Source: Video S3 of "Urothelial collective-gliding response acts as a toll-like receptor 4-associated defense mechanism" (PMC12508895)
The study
The authors use two-photon microscopy through an imaging window in living, anaesthetised female mice to film the urothelium (the epithelium lining the bladder), and test how it behaves when exposed to tumour cells or other stimuli and what signalling is involved.

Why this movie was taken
It tests a role for integrin-related signalling using dasatinib, a Src inhibitor. The bladder was pretreated with poly-L-lysine and given MB49 mouse bladder cancer cells 3 days before imaging. The same bladder is filmed before and after intravenous dasatinib (10 mg/kg). Cyan: urothelial cell nuclei, carrying the nuclear biosensor EKAREV-NLS. Magenta: Qtracker 655, a tracer injected together with dasatinib to confirm delivery; the source of any magenta before injection is not stated. Single panel; the clock is hours:minutes, running from -02:00 to 01:55, with negative times taken to be before the drug. One frame every 5 min; a label marks the dasatinib period. Scale bar 100 µm.

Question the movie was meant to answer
How do the urothelial cells behave over time in a tumour-bearing bladder, and does anything about this differ after dasatinib?

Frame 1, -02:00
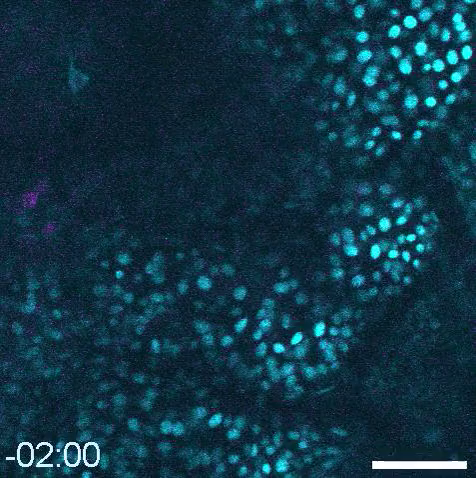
The urothelium is a stratified barrier: small basal cells grip the basement membrane through integrins, intermediate cells lie above them, and large umbrella cells seal the lumen. It is normally a quiet, slowly renewing tissue whose cells hold their places, although bladder filling and emptying fold and stretch it. Here poly-L-lysine, which is known to disrupt the protective surface layer, probably helped the MB49 cells to attach, and the epithelium has had three days to respond to them. Integrin engagement activates Src and focal adhesion kinase, which control adhesion turnover and migration. Dasatinib will test whether the cells' behaviour needs that pathway, though it also blocks Abl and other kinases.

Two hours before the drug, urothelial cells carrying EKAREV-NLS form dense islands and bands of mostly round to oval, separate nuclei. The nearly empty areas between them are probably stroma or lumen, as expected where one optical plane cuts a folded epithelium. Smaller, tightly packed nuclei in some islands may be basal cells and larger ones intermediate cells, but depth also affects apparent size. The tumour cells have no identified label here, and nuclear brightness alone does not report ERK activity. The weak Qtracker-channel patches precede injection, so they may be autofluorescent cells. Whether the urothelial cells are moving requires later frames.

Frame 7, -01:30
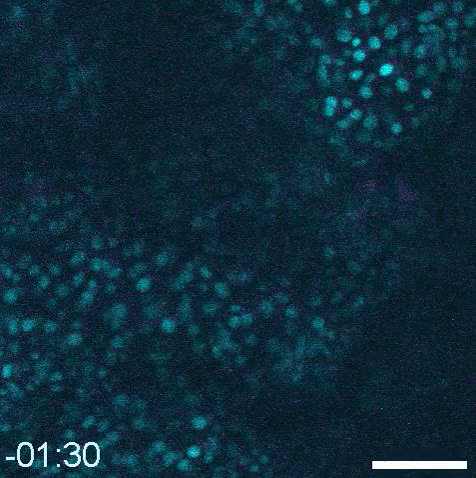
The urothelial cells are moving collectively, even before dasatinib. In the upper island, a recognisable pair of touching nuclei advances steadily, about 50 µm in 30 minutes, while neighbouring nuclei travel the same way; the lower bands also shift in broadly that direction. Autofluorescent-looking cells and a thin, flattened nucleus beside the island barely move, so drift of the whole bladder cannot explain this. These fixed cells are probably stromal, which favours stroma over lumen in the areas between islands.

At roughly 100 µm per hour, the cells outpace many migrating epithelial sheets. The simplest reading is that they slide as a connected sheet, perhaps through coordinated integrin adhesion turnover and cell–cell junctions, although passive pulling on the epithelium remains possible.

The smaller island's abrupt loss within 5–10 minutes more likely reflects a change in imaging depth than cell death or migration. Nuclear dimming therefore says nothing about ERK.

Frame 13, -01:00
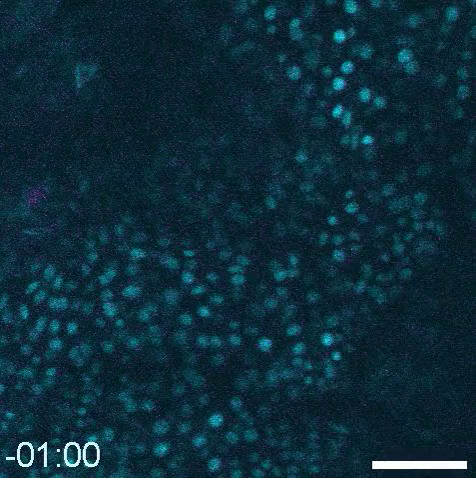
The urothelial cells keep travelling together without the drug, but at an uneven pace. Distinct nuclei in the upper island, the middle band and the lowest band all move about 35–50 µm in the same general direction over these 30 minutes. Neighbours largely keep their spacing, so cells hundreds of micrometres apart seem to move as one coherent sheet, probably coupled by junctions.

All regions appear to slow together around -01:20 to -01:15, to about 3 µm in 5 minutes, then recover to more than 10 µm by -01:00. A star-shaped, probably stromal cell shifts roughly 10 µm the opposite way between -01:25 and -01:05 and then partly returns, so much of this dip probably reflects movement of the bladder wall rather than cells stalling. Because that shift opposes the cells' travel, it cannot have produced their advance.

Small nuclei gradually appear between the upper island and the lower bands from about -01:15, as the autofluorescent patches there fade. That gap is therefore not simply a break in the epithelium, as I suggested; the islands are probably parts of one folded sheet. Sliding of the sheet along the fold and a change in its depth could both expose these cells, so they are not evidence of proliferation.

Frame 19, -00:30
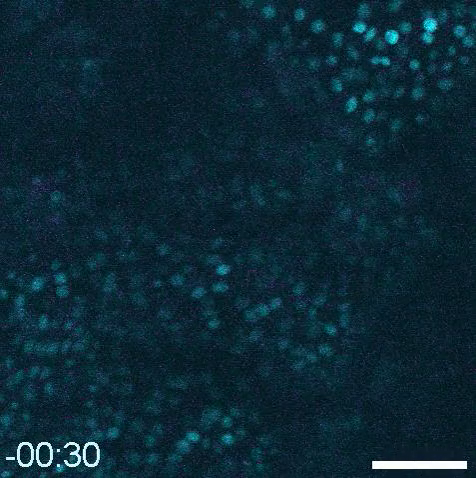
The urothelial cells are still advancing as a coupled sheet shortly before dasatinib. In the middle band, a bright nucleus and the short chain of nuclei beside it keep nearly the same arrangement while travelling about 40 µm in 25 minutes, in the earlier direction. The autofluorescent patch beside the epithelium barely shifts. The drug will therefore meet motion that has persisted for about 90 minutes.

The sheet does not advance at a constant rate. Cells in every region slow together to about 4 µm per 5 minutes around -00:40, speed up again, and slow to about 4–6 µm by -00:30. The star-shaped stromal cell meanwhile creeps against the cells' direction, so small wall movements account for part of this. The upper island covers less ground than the middle band throughout, as expected if different parts of a folded epithelium meet different resistance or move partly out of the plane.

The small cells bridging the islands fade, and by -00:30 the lower bands are also dim, yet the upper island stays sharp. This uneven loss most likely reflects folding or tilting tissue leaving focus, rather than cell death or an ERK response.

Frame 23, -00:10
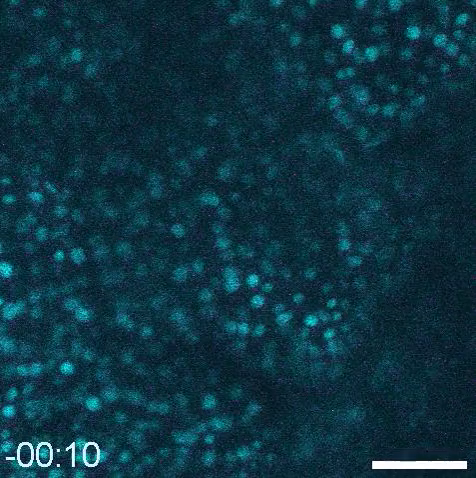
The urothelial sheet is still travelling in its earlier direction ten minutes before dasatinib. Between -00:25 and -00:20 cells in all regions move only about 3 µm, then they advance roughly 15 µm in the next interval and about 7 µm in the one after. Upper-island and middle-band cells both cover about 30 µm over the whole 20 minutes. The slow interval was therefore shared and temporary, and the refocus described below may have exaggerated both the dip and the catch-up. In the lower bands, most nuclei that can be matched from -00:15 to -00:10 shift 5–8 µm in 5 minutes.

Between -00:20 and -00:15, many more nuclei, often larger and rounder, abruptly become visible in the lower bands and the gap above them. Background brightens too, so a change of focal plane, perhaps with altered imaging settings, is the likeliest cause; division or ERK activation would not replace the nuclear pattern this quickly. The new plane may pass through intermediate cells, supporting one folded, layered epithelium. Later drug comparisons should therefore rely on movement, not brightness or cell number.

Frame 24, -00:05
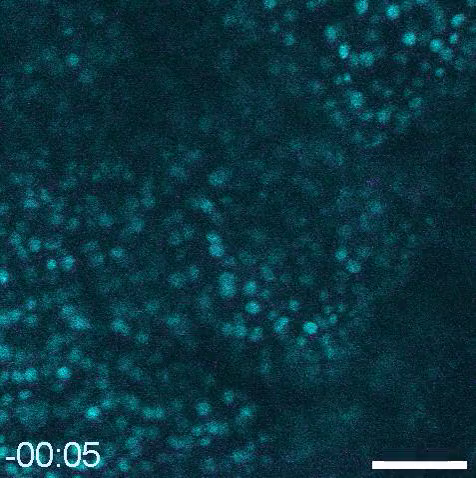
The urothelial sheet is still moving in the last frame before dasatinib, so the drug will meet active motion rather than tissue already coming to rest. Matched nuclei in the upper island, the middle band and the lower bands shift about 7–8 µm in 5 minutes in the shared earlier direction, roughly 85–95 µm per hour. All regions have therefore recovered from the shared slow interval before -00:20.

Toward the left, cells move less evenly. Some nuclei advance only about 5–6 µm while a few cover 11–13 µm, and one adjacent pair draws slightly closer together. The cells are probably coupled but deformable, or several layers are sliding at different rates, though small depth shifts could add to the spread.

Most nuclei can be matched between frames, unlike during the earlier refocus, so these displacements are trustworthy. The nucleus-poor dark band that separates the middle and lower patches stays roughly in place while nuclei on both sides advance, so drift of the whole bladder is unlikely to explain the motion. Such a fixed band is probably stroma or a vessel beneath the sheet.

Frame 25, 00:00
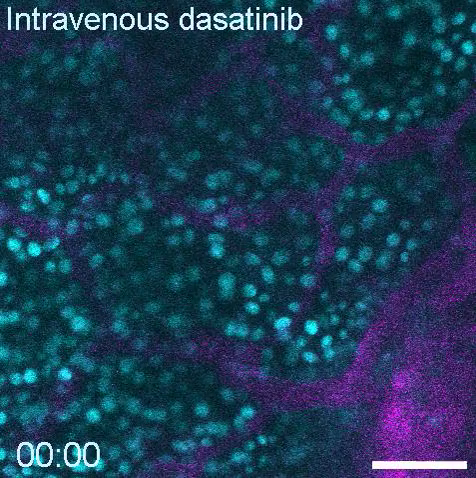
Dasatinib has entered the circulation: the co-injected Qtracker fills a branching vessel network absent five minutes earlier. Its fine branches run around and between clusters of urothelial nuclei, matching the capillary plexus known to lie just beneath, and indent, the urothelium. The dark band between the middle and lower patches, present before injection while cells moved around it, now fills with tracer as a large vessel. Some gaps I attributed to folding are therefore capillary-bearing stroma between patches of epithelium, and the cells were sliding over a nearly fixed vascular bed. The tracer confirms delivery to the vessels but not drug entry into the cells or Src inhibition.

The urothelial cells barely advance over this interval. Most matched nuclei in every region shift only about 1–3 µm, with no common direction, against 7–8 µm in the previous five minutes. Dasatinib could act within minutes, but the exact injection time within this interval is unknown, and the whole sheet has briefly slowed to about 3 µm per interval before. A transient pause or handling effect remains possible, so later frames must show whether the slowing lasts.

The additional, sharper nuclei probably reflect altered focus or settings, not proliferation or ERK activation.

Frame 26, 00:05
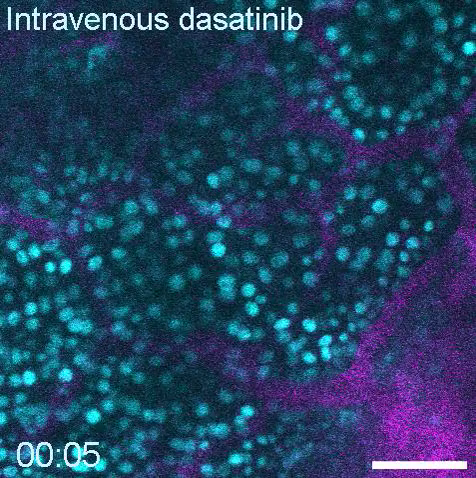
The urothelial sheet has now almost stopped, and the halt is tissue-wide. Matched nuclei in the upper island, the middle patches and the lower left hold position to within about 0–3 µm over these five minutes, with no consistent direction, against 7–8 µm in the last interval before the drug. The Qtracker-filled vessels now supply a clear stromal landmark. Their branch points also stay put, so the epithelium is barely sliding over its vascular bed.

Earlier slow spells also involved every region, so a shared halt alone does not set this one apart. It is deeper, with cells moving about 1–2 µm rather than at least 3 µm per interval, and it has lasted two intervals without the rebound that followed the others. Rapid Src inhibition, slowing the adhesion turnover needed for crawling, would fit, with neighbours staying in place rather than detaching. A response to the injection itself, or a change in bladder tension, could look similar, and ten minutes is too short to show a lasting arrest.

Nuclei sharpen at the lower left while others fade at the upper left, most likely a slight depth or tilt change rather than an ERK response.

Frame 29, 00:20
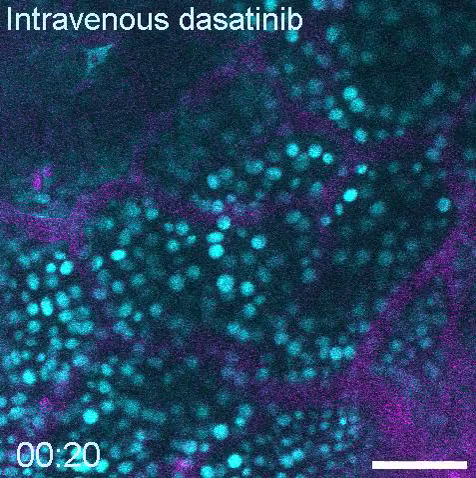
The urothelial cells remain stalled after dasatinib, and the arrest now looks sustained. Recognisable nuclei in the upper island, the middle patches and the lower left stay within about 0–3 µm of their positions over 15 minutes, whereas the average pre-drug pace would have carried them roughly 25 µm. The Qtracker-filled vessel junctions and the star-shaped autofluorescent cell also hold still, so the epithelium is not sliding over its stroma.

This stop has already outlasted each of the tissue-wide slow spells seen before the drug, which eased within about 15 minutes, and it is deeper. That strengthens the case for Src inhibition slowing adhesion turnover. The cells keep their spacing and no gaps open between them, so they seem to lose motility without losing attachment. An injection-related change in bladder tension is less likely but not excluded.

Small nuclei appear in the patches beyond the large vessel, while upper-island nuclei dim and nearby nuclei along the vessel are replaced by others. Compact bodies in the Qtracker channel also appear beside the left vessel junction, close to where autofluorescent patches lay before injection. A gradual depth or tilt change is the likeliest cause, rather than migration or division.

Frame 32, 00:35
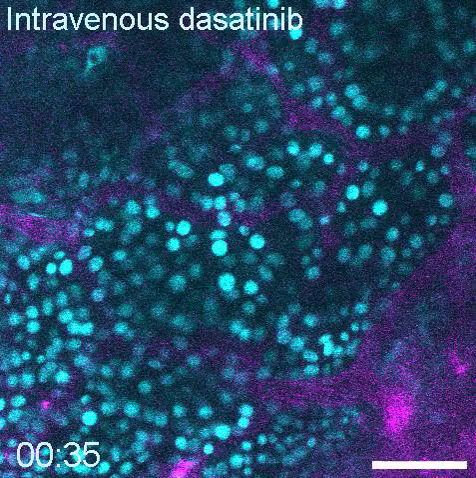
The urothelial cells remain largely arrested 35 minutes after dasatinib. Matched nuclei in the middle patches and at the lower left stay within about 0–3 µm over these 15 minutes. Some beside the upper and right-hand vessels shift 3–5 µm, but the Qtracker-filled vessels next to them shift by about the same amount in the same direction, roughly opposite to the pre-drug travel. These cells are therefore being carried with slightly deforming tissue rather than creeping over it, and no residual migration is evident.

The arrest now outlasts every slow spell seen before the drug, which fits sustained Src inhibition better than a brief reaction to injection. Matched neighbours keep their arrangement, suggesting that cell–cell and basement-membrane attachments persist.

Between 00:25 and 00:30, nuclei beside the large vessel are abruptly replaced, others beyond it disappear, and patches in the Qtracker channel brighten. A depth or tilt change best explains all three together; rapid migration, cell death or vessel leakage is not needed.

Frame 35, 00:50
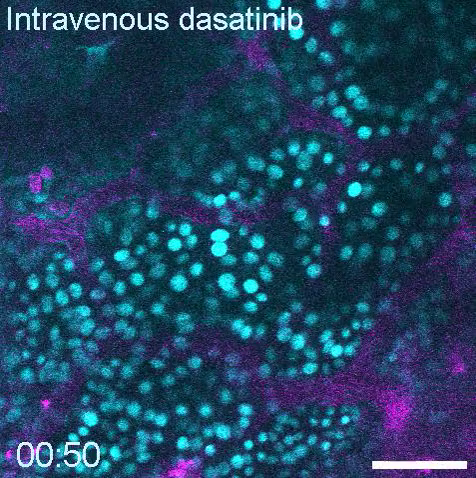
The urothelial cells remain arrested 50 minutes after dasatinib. Recognisable nuclei in the middle patches, beside the upper vessel and at the lower left stay within about 0–3 µm over 15 minutes. One bright nucleus near the right-hand vessel shifts 3–4 µm, with no matching movement around it. The small shifts seen earlier have therefore not grown into renewed migration. Neighbours keep their spacing, so the cells still seem attached to one another and to their stroma, as expected if Src inhibition stalls adhesion turnover without dissolving adhesions.

Several nuclei at the left and in the patch below the upper vessel fork vanish or are replaced between 00:35 and 00:40, while their surviving neighbours stay put. Two compact Qtracker-channel bodies return there in the same step, after dropping out of view at 00:35, and a capillary bordering the left patch becomes clearer. A local depth or tilt change that brings more stroma into view fits best. The bodies lie close to where autofluorescent patches were seen before injection, so they are probably autofluorescent stromal cells rather than cells that have taken up tracer. Small, crowded nuclei, probably basal, sharpen below the large vessel by 00:50, also without evidence of division.

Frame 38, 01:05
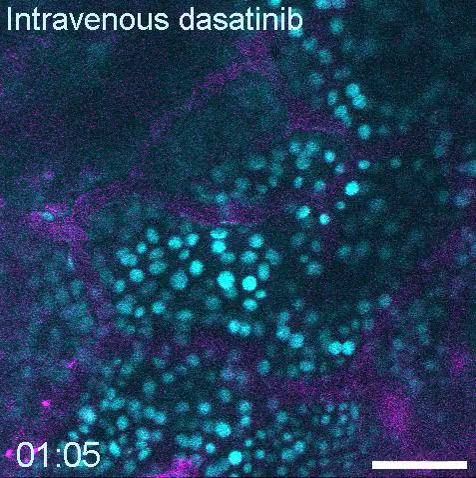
The urothelial cells remain arrested 65 minutes after dasatinib. Across the middle patch, beside the upper vessels and in the lower band, most matched nuclei lie within about 1–3 µm of where they were 15 minutes ago. A few, mainly in the lower band, shift 4–5 µm, against roughly 20 µm expected at the pre-drug pace. The patches neither scatter nor open gaps, which still fits stalled adhesion turnover with attachments retained. With no untreated comparison here, motion stopping for another reason is still possible.

The left-hand patch fades into blur while the Qtracker-filled capillary separating it from the middle patch sharpens into a continuous branch. The upper vessel loop also clears, and the compact bodies near the left junction fade. A local depth or tilt change explains these together without cell loss. The newly framed patches show the epithelium nestled in the capillary meshes. Two small, elongated nuclei sharpen against the left vessel; their shape and position suggest endothelial cells or pericytes rather than urothelium.

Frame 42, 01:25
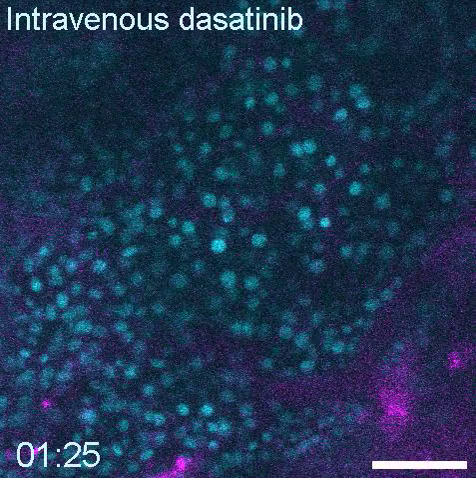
The urothelial cells remain arrested 85 minutes after dasatinib. Matched nuclei in the middle patch, beside the right-hand vessel and in the lower band lie mostly within 1–4 µm of where they were 20 minutes earlier, with a few about 5 µm away. The average pre-drug pace would have carried them roughly 30–35 µm. The small bias shared by these shifts does not follow the pre-drug direction, which points to slight tissue displacement rather than residual creep of the sheet. Sustained Src inhibition still fits, without being proved.

Between 01:15 and 01:20, the upper and left capillary loops fade while nuclei appear across the meshes they enclosed and over the left patch. Cells could not have migrated in that fast, especially with their neighbours fixed, so the plane has probably moved toward the lumen there. This refines my earlier reading of gaps between patches: the epithelium probably continues above the capillaries that indent it from below. The middle patch then dims in place, most likely through focus or signal loss rather than an ERK response or cell death.

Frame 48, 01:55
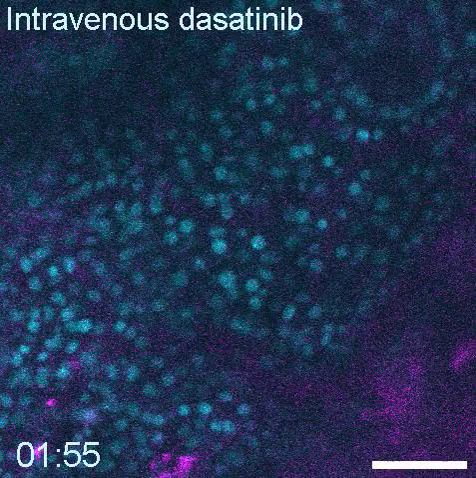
The urothelial cells stay arrested to the end of filming, almost two hours after dasatinib, with no recovery of migration. Most matched nuclei in the middle patch, beside the right-hand vessel and in the lower band lie within 1–4 µm of where they were 30 minutes earlier, a few 5–6 µm away, against 35–50 µm expected at the pre-drug pace. Several middle-patch cells shift slightly opposite to the earlier bias, which favours small tissue displacements over residual creep.

The middle patch's lower margin loses nuclei from about 01:30, while an arc of nuclei sharpens around the upper mesh and the lower right vessel signal blurs. Interior cells stay fixed, so a further tilt or depth change fits better than cell loss. Two touching nuclei near that margin probably overlap; no division is evident.

Directed sliding before the drug and prompt, lasting arrest after it support Src-family-dependent motility. Without a vehicle control, washout or a Src-activity readout, injection effects and off-target kinase inhibition remain possible.

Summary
The urothelium is a layered barrier attached to its basement membrane and underlying stroma; integrin–Src signalling is known to promote the adhesion turnover cells need to crawl. Three days after poly-L-lysine and MB49 cells, the urothelial cells were not holding their places. From -02:00 to -00:05 their nuclei travelled in a common direction, averaging about 100 µm per hour. Neighbours largely kept their spacing, while probably stromal cells and the dark bands between islands, at least one of which later proved to hold a vessel, moved much less and, where they did, mainly the opposite way. The pace dipped briefly in all regions together around -01:15, -00:40 and -00:20 and recovered each time; small movements of the bladder wall explain part of this. By 00:00 Qtracker filled the vessels and urothelial movement had dropped sharply; by 00:05 all regions had nearly stopped. The cells stayed arrested until 01:55, most nuclei shifting only 1–4 µm over 15–30 minutes and less than 4 µm net (median) from 00:05 onward. They neither scattered nor opened obvious gaps, so motility probably fell without loss of attachment. Nuclei also appeared, faded or changed abruptly, most likely because the imaging depth changed; this movie therefore cannot report division, death or ERK activity.

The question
In this tumour-bearing bladder the urothelial cells move collectively, directionally and persistently, and that movement almost ceases after dasatinib. The movie answers the descriptive question clearly: displacement with brief dips from -02:00 to -00:05, near-arrest at 00:00–00:05, and no recovery through 01:55. It answers the mechanistic question only partly. The timing supports Src-family-dependent migration, but there is one bladder, no vehicle injection, washout or Src readout, and dasatinib also inhibits Abl and other kinases. A change in bladder tension could contribute. The movie also cannot show that tumour cells caused the motion, because no tumour-free bladder appears and the MB49 cells are unlabelled. Poly-L-lysine itself sheds umbrella cells, although that damage was repaired within hours in other work (PMC6780635).

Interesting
1. Urothelial cells stop within about 5–10 minutes, without scattering. Active crawling may need continuous kinase signalling, with adhesions locking when it ceases. Dasatinib can also act within minutes through RhoA–ROCK, as shown for endothelial permeability (PMC5387130), so altered contractility is a rival cause. The stop is clear, its cause less so. Test with vehicle, a more selective Src inhibitor, a ROCK inhibitor, washout, and imaging of phospho-paxillin and focal adhesions.

2. Cells hundreds of micrometres apart move together before the drug, and even their slow spells are shared. Junctions may transmit force across a deformable sheet, but shared dips can also come from movement of the bladder wall. I am fairly sure of the coherence, less of whether the dips are cellular. Test with volumetric tracking, E-cadherin disruption and mosaic Src inhibition.

3. A star-shaped, probably stromal cell shifts about 25–30 µm between -02:00 and 00:05, then holds still. It moves against the epithelium's direction, so the sheet is not dragging it along and drift has, if anything, made the cells look slower. Crawling cells could be pulling their substrate backward, or the bladder wall may have drifted; the stroma did not spring back after the arrest, which leans toward drift. I am unsure, since the cell's identity across depth changes is only probable. Test by labelling vessels and collagen before the drug and measuring epithelial motion relative to them.

